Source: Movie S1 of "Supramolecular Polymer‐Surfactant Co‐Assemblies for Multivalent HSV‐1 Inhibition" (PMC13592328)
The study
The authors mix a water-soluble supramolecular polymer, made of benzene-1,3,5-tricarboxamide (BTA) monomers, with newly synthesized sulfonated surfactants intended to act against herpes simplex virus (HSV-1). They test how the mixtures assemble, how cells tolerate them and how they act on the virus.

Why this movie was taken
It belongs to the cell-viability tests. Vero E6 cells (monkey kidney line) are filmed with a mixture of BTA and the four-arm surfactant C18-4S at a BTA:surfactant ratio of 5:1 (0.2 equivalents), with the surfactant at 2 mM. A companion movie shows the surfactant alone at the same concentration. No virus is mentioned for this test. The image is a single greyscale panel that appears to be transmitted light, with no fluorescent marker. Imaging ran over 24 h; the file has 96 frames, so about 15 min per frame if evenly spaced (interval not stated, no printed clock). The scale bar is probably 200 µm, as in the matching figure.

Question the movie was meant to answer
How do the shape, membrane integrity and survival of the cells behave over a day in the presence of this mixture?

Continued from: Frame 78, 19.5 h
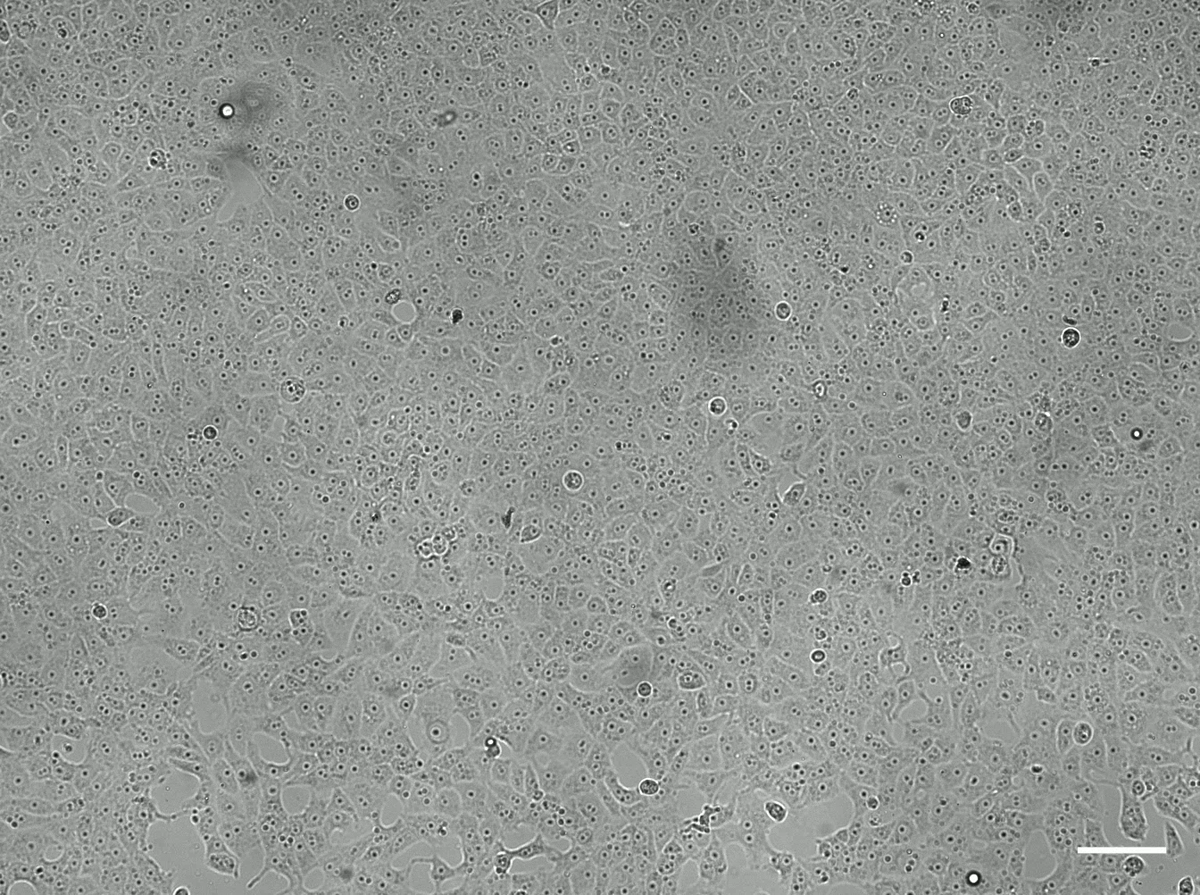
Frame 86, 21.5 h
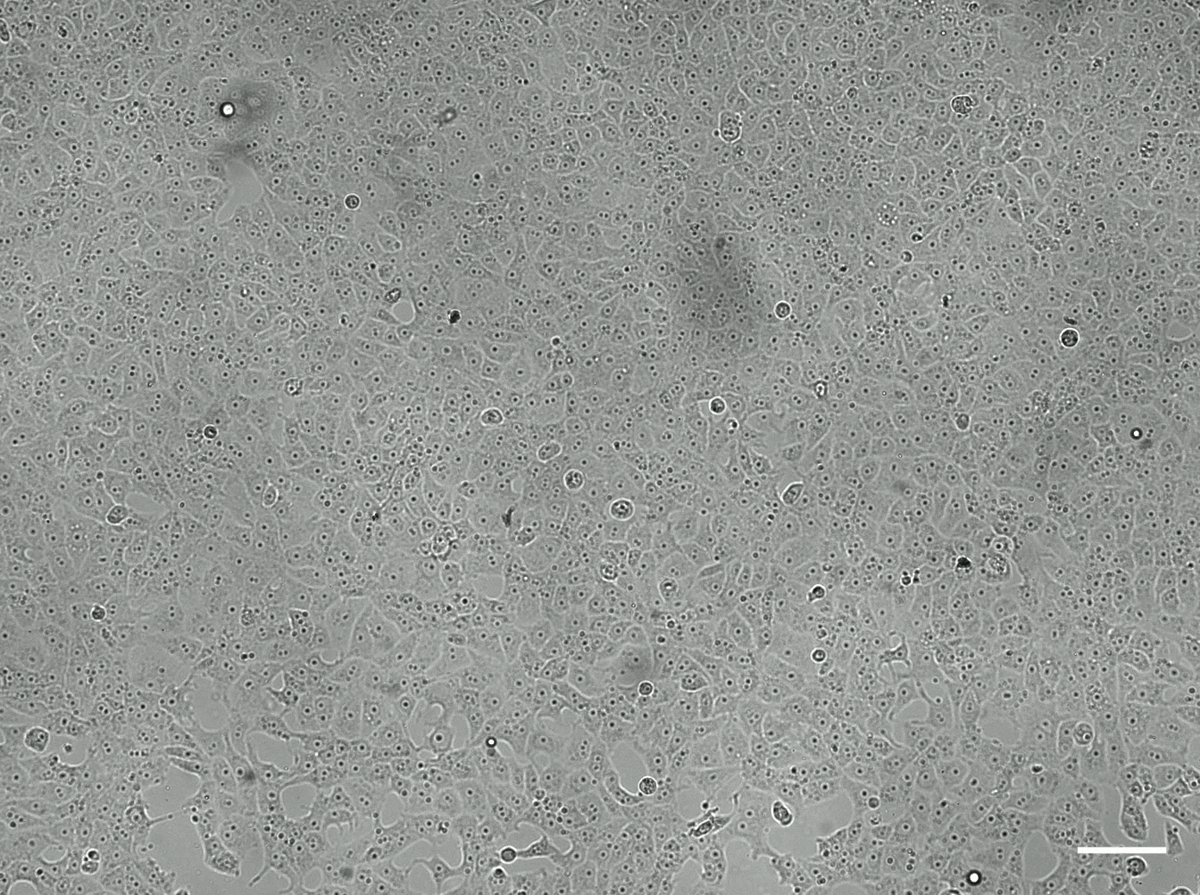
Cells in the sheet are still contracting and rounding at 21.5 h, but none of those I can follow completes a clear division in these two hours. Near the centre, a flat cell pulls into a pointed, bright-rimmed shape at 19.7 h and is a sphere by 20.2–20.5 h, with a tail that shortens and disappears. To its upper left, another cell becomes compact by 20.5 h, and a third rounds between them by 21.5 h. This staggered timing fits separate mitotic entries, with cortical actomyosin tightening as adhesions release, although early detachment remains possible.

The neighbouring sphere that rounded by 18.4 h is still undivided after three hours, strengthening the case for mitotic delay or dying. Left of centre, the large granular sphere loses its round outline and leaves a smaller, granular body, favouring collapse over recovery. The multi-bodied cluster also loses refractility, as expected of dying fragments, though flattening is possible.

The gaps change little and nucleoli remain distinct, so the failures still look confined to single cells.

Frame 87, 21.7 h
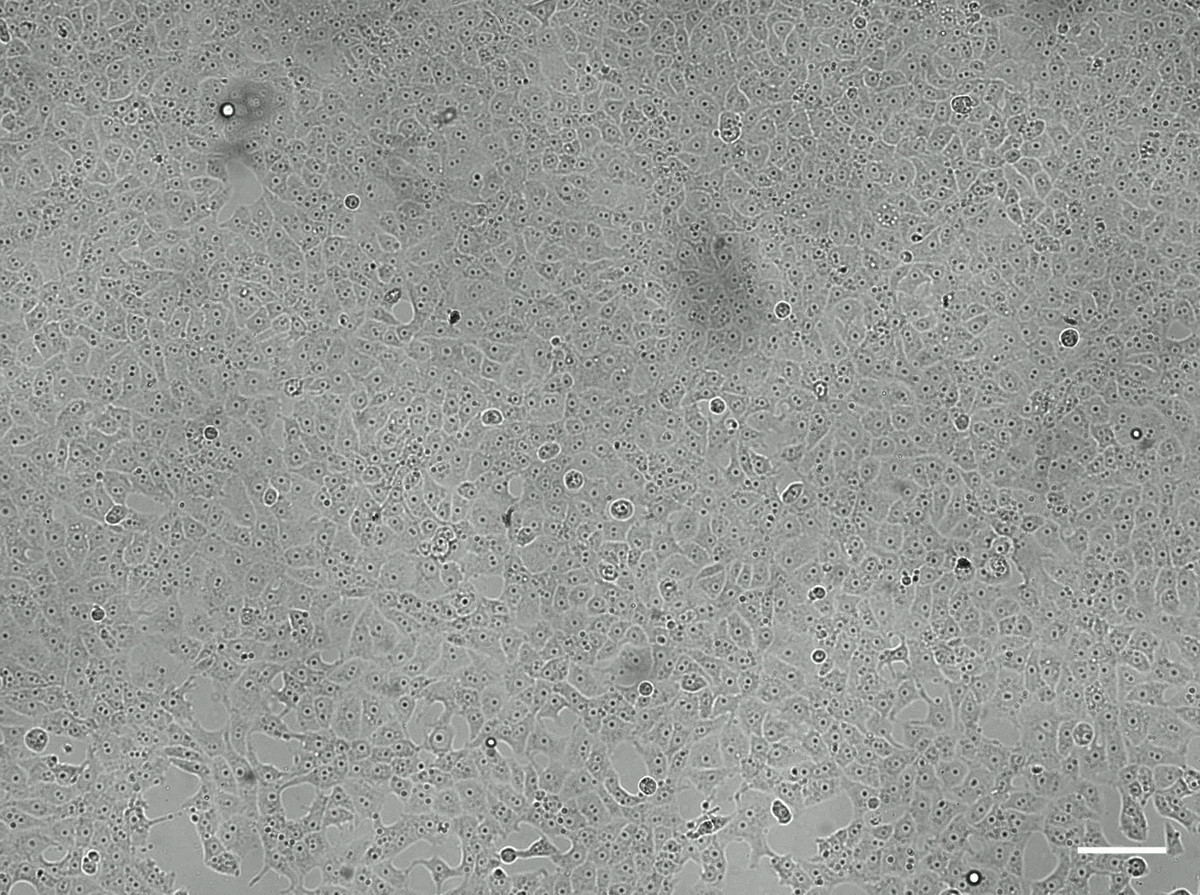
The sheet is nearly unchanged over this quarter hour, and the rounded cells near the centre remain paused. Both the older spheres and the one that rounded most recently stay in place with granular interiors, and none shows a clear chromosome bar or cleavage furrow. For the newest, this is still compatible with normal mitosis. The sphere that rounded by 18.4 h has now waited more than three hours, which continues to favour checkpoint delay or early dying.

Just left of these cells, beside a dark remnant, a small clear space opens slightly into a distinct oval. The bordering cells have probably pulled back a little as cortical tension outweighs a weakened contact, although such a small opening could close again.

The upper-left and lower gaps keep their outlines, and attached cells retain distinct nucleoli. Nearly 22 h in, there is no late, sheet-wide loss of adhesion or overt lysis, though subtle membrane leakage would remain invisible here.

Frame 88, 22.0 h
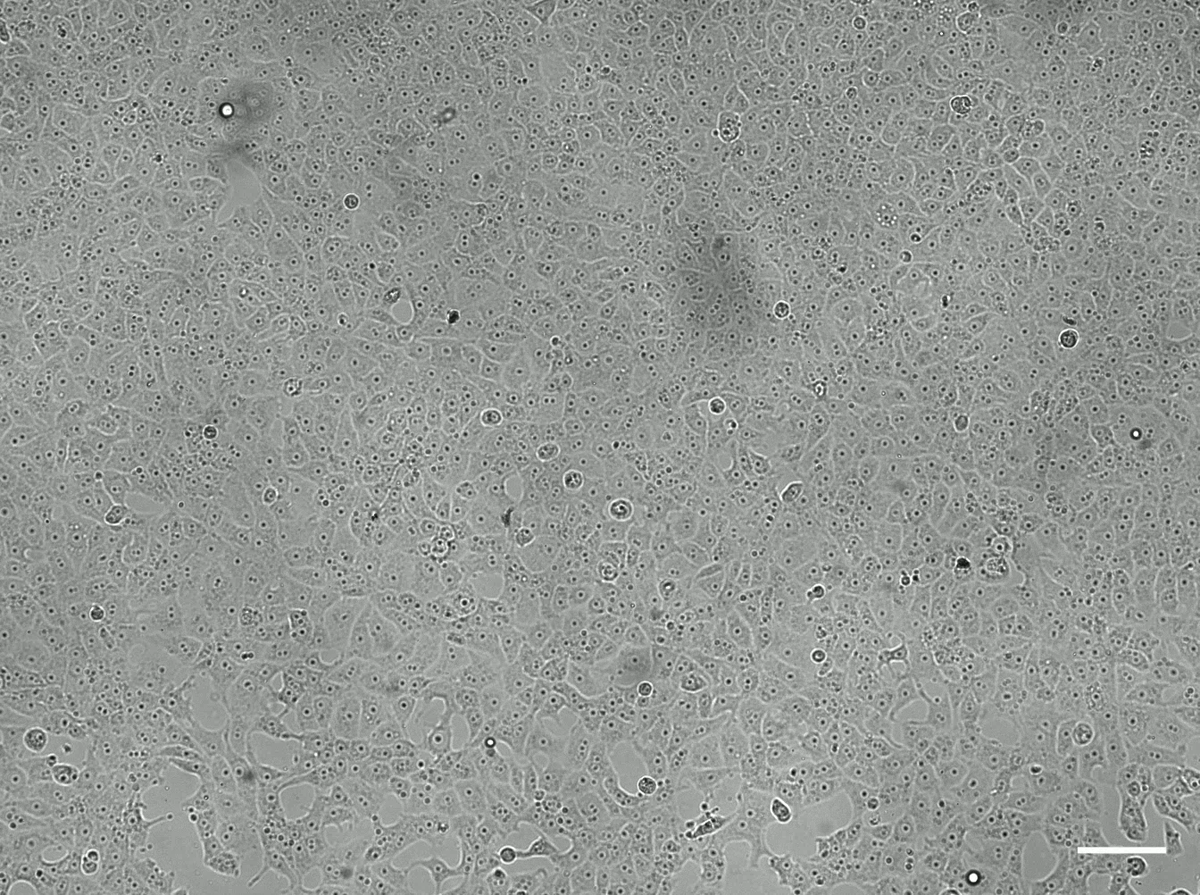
The sheet continues its slow single-cell turnover, and the group of rounded cells near the centre remains stalled. All still hold their places with granular interiors and no chromosome bar or furrow. The most recently rounded one has been round for only about half an hour, so normal mitosis remains possible. The older ones have used up more of that time, and delay or early dying becomes a little more likely for them. Below this group, a small cell remains partly rounded and granular, so it is neither clearly respreading nor breaking up.

At the lower-left margin, a granular rounded cell newly stands out beside an older sphere; it probably contracted in place, although a loose cell could have drifted in.

The oval space beside the dark remnant persists and looks slightly larger, so it did not quickly reseal, and another small space right of centre becomes clearer. Local retraction probably explains both. Other gaps and nucleoli are essentially unchanged, giving no sign of general lysis.

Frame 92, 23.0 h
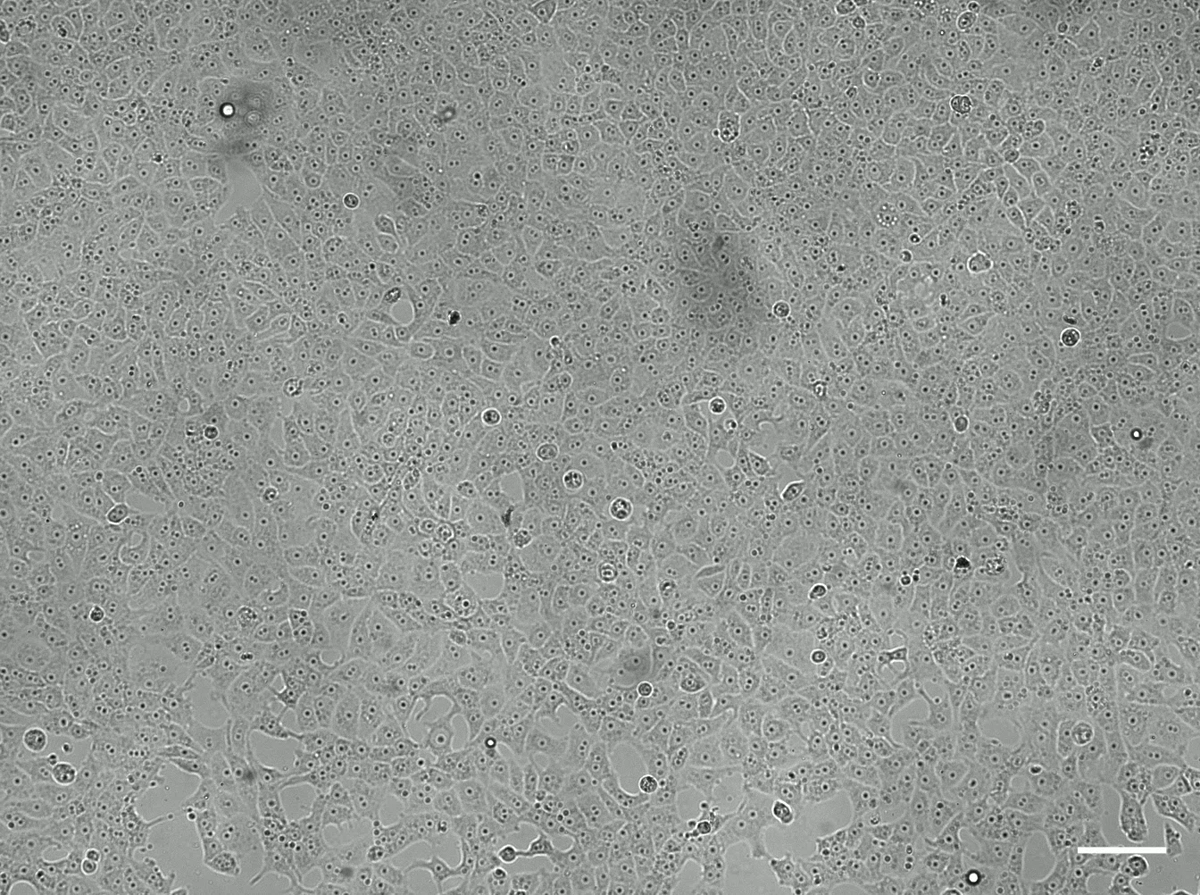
Cells are still entering contraction at 23 h, while the rounded group near the centre stays stalled. In the upper right half, a flat cell pulls into a bright-rimmed, nearly round body between 22.7 and 23.0 h, as its cortex tightens and adhesions release. That speed fits mitotic entry, but no chromosome bar is visible yet, so early detachment is possible. None of the central spheres divides. The one at the upper left of the group has shrunk into a smaller, denser sphere, which favours volume loss in a dying cell, and the newest has now been round for about 1.5 h.

Beside the dark remnant, the oval space has clearly enlarged since 22.0 h and has become angular, so its bordering cells are still pulling back. Farther right, a round body beside a granular cluster is lost by 22.7 h, leaving the fragments; it probably collapsed or detached, though flattening is possible. An elongated granular cell at the lower margin shrinks, consistent with late breakdown.

The surrounding sheet stays joined with distinct nucleoli, so nearly a day in the mixture still shows scattered losses, not general lysis.

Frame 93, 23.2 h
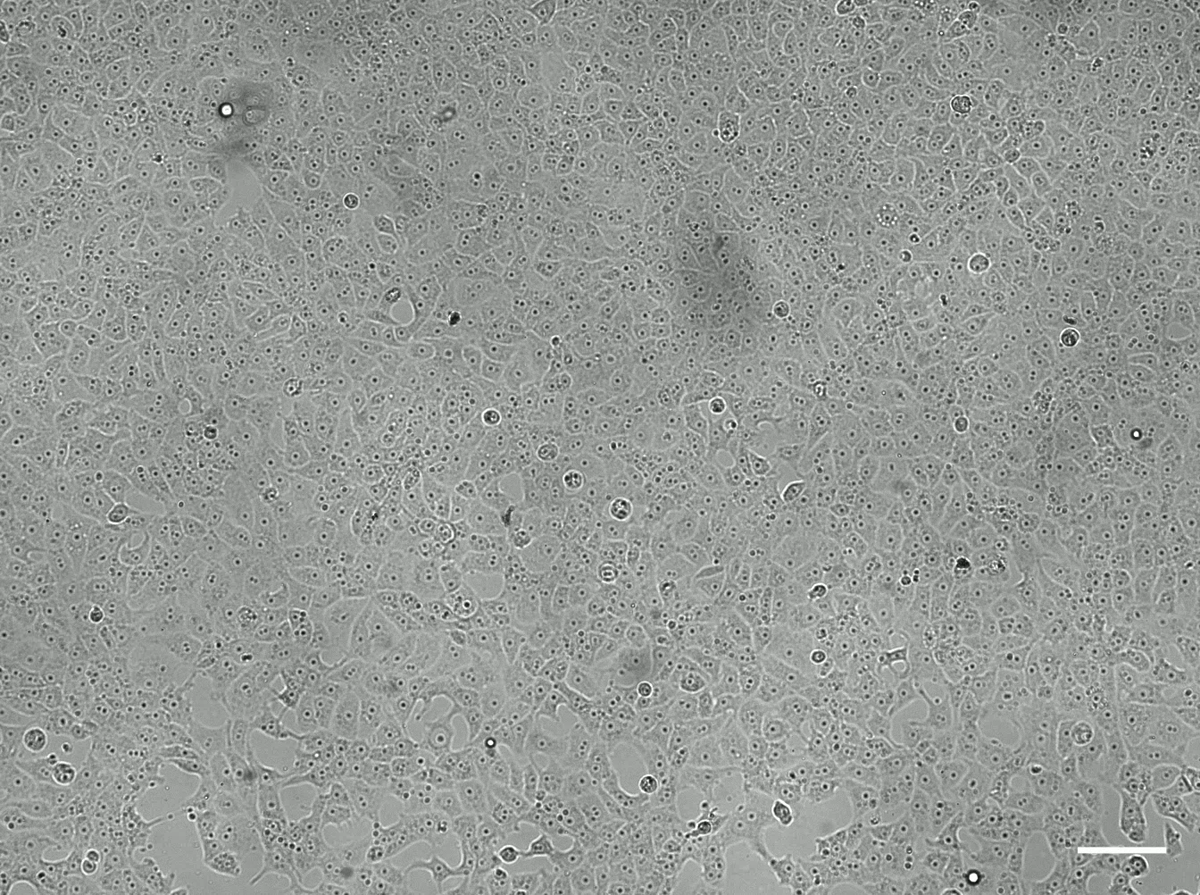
The sheet changes little over this quarter hour. In the upper right half, the cell that began contracting by 22.7 h is now a smoother, fuller sphere, as expected when cortical actomyosin tension evens out and the last adhesions release. That favors mitotic entry a little over uneven early detachment, but it shows no chromosome bar or furrow yet. The spheres near the centre still do not divide, so delay or dying remains the likelier reading for them.

In the lower right half, a small, long-rounded body becomes more lobed, which fits blebbing better than division because no matched daughters appear. Below it, the clear space between attached cells gains a sharper, rounder edge, probably as its bordering cells pull back slightly under tension, though thin lamellae could still reseal it.

Neighbouring cells stay joined with distinct nucleoli, so there is still no general lysis.

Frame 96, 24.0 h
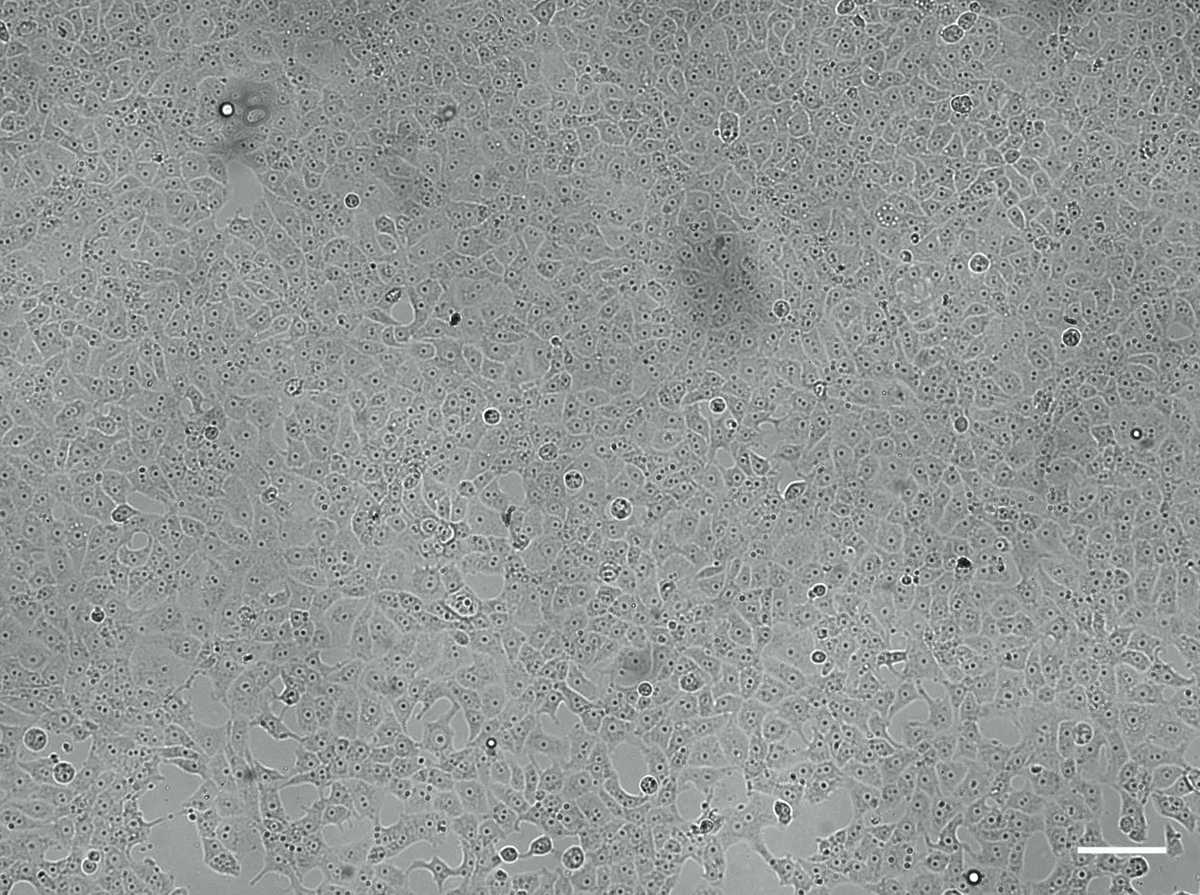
The sheet reaches 24 h still joined and active, with new rounding at its margins while the older rounded cells stay stalled. Near the upper-right margin, a cell takes on a smooth, bright-rimmed form from about 23.5 h. At the lower margin, a tailed cell becomes compact and another round body stands out beside it by 24.0 h. Cortical contraction fits mitotic entry, but neither chromosome bars nor furrows are visible, so early detachment remains possible. The sphere in the upper right half has now waited about an hour undivided, and the central spheres do not recover.

Below and left of centre, a rounded cell at a gap edge becomes broader and more angular, probably rebuilding adhesions. At the lower left, another cell contracts and becomes more refractile, favouring retraction or early death.

Across the day, completed divisions and gap repair in the first half, and lasting attachment throughout, argue against general lysis. Later contraction without division, scattered deaths, looser lower edges and the partial reopening of the upper-left gap suggest stress, but assigning it to the mixture needs an untreated control, and subtle leakage needs a dye.

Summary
Vero E6 cells form a flat sheet through adhesions to the dish and to each other, and membrane integrity maintains their volume and ion balance. C18-4S could disrupt membranes; BTA fibres may lower its free concentration, though neither is visible here. The sheet began nearly confluent and stayed attached throughout. Several cells divided from 0.5 h; one rounded, held a probable metaphase plate and divided between 1.5 and 2.5 h, and its daughters flattened by about 4.5 h. Others stalled early: a cell near the centre held a plate from 2.0 h, split only at about 4.5 h and then broke into several bodies. From about 4 h, scattered cells became lobed or fragmented, consistent with apoptosis. Probable divisions with respreading continued to about 11 h, and neighbours closed a crescent-shaped space by 11.9 h. From about 13 h, most rounding that could be followed came without a plate or a clear division; some cells drew in with nucleoli intact, which suggests contraction outside mitosis. The lower sheet loosened from about 7–10 h, its lower-left gap growing about 1.8-fold from 10.1 to 24.0 h, and the upper-left gap, narrowest near 6–7 h, partly reopened. At 24.0 h most cells remained attached with distinct nucleoli.

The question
The movie answers the question largely for shape and attachment: most cells stay spread and joined from 0.0 to 24.0 h, while a minority rounds, retracts or fragments. Survival is supported by division, respreading and gap closure in the first half, but no surviving fraction was counted. The surfactant-alone film differs sharply: gaps open by 2.5 h, most cells have rounded by about 12 h, and by 24 h only clusters and isolated cells remain. An automatic count of round refractile bodies rises from about 130 to about 1,500 there by 11 h, but stays near 40–120 in the mixture. This fits protection by BTA, with one field of each and different starting fields. Membrane integrity is only inferred, since limited leakage would be invisible without a dye, and the remaining stress cannot be assigned to the mixture without untreated cells.

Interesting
1. Rounded cells change character over the day. Early ones often show a chromosome plate, and some divide while others stall; later ones, such as one near the centre round from 18.4 to 24.0 h, show neither plate nor division. This could mean mitotic arrest early and adhesion loss later, a weak form of the rounding seen with surfactant alone, or light damage. Confidence is moderate for the pattern, low for cause. Histone and tubulin reporters, with untreated and unilluminated controls, would test it.

2. Cells lose coverage mainly along the lower part of the sheet. The surfactant-alone film also loses cells from one side first, so a gradient in density, fluid, temperature or exposure could weaken adhesion locally. Confidence is high for the pattern, low for cause. Rotating the dish, imaging several fields and staining paxillin and E-cadherin would help.

3. Attached cells look more compact, with clearer borders, at 21.5–24.0 h than at 0.0 h. Crowding after division, raised contractility or volume loss could do this, but focus may contribute. Confidence is low to moderate. Cell counts, volume imaging, actin staining and myosin inhibition could separate these.

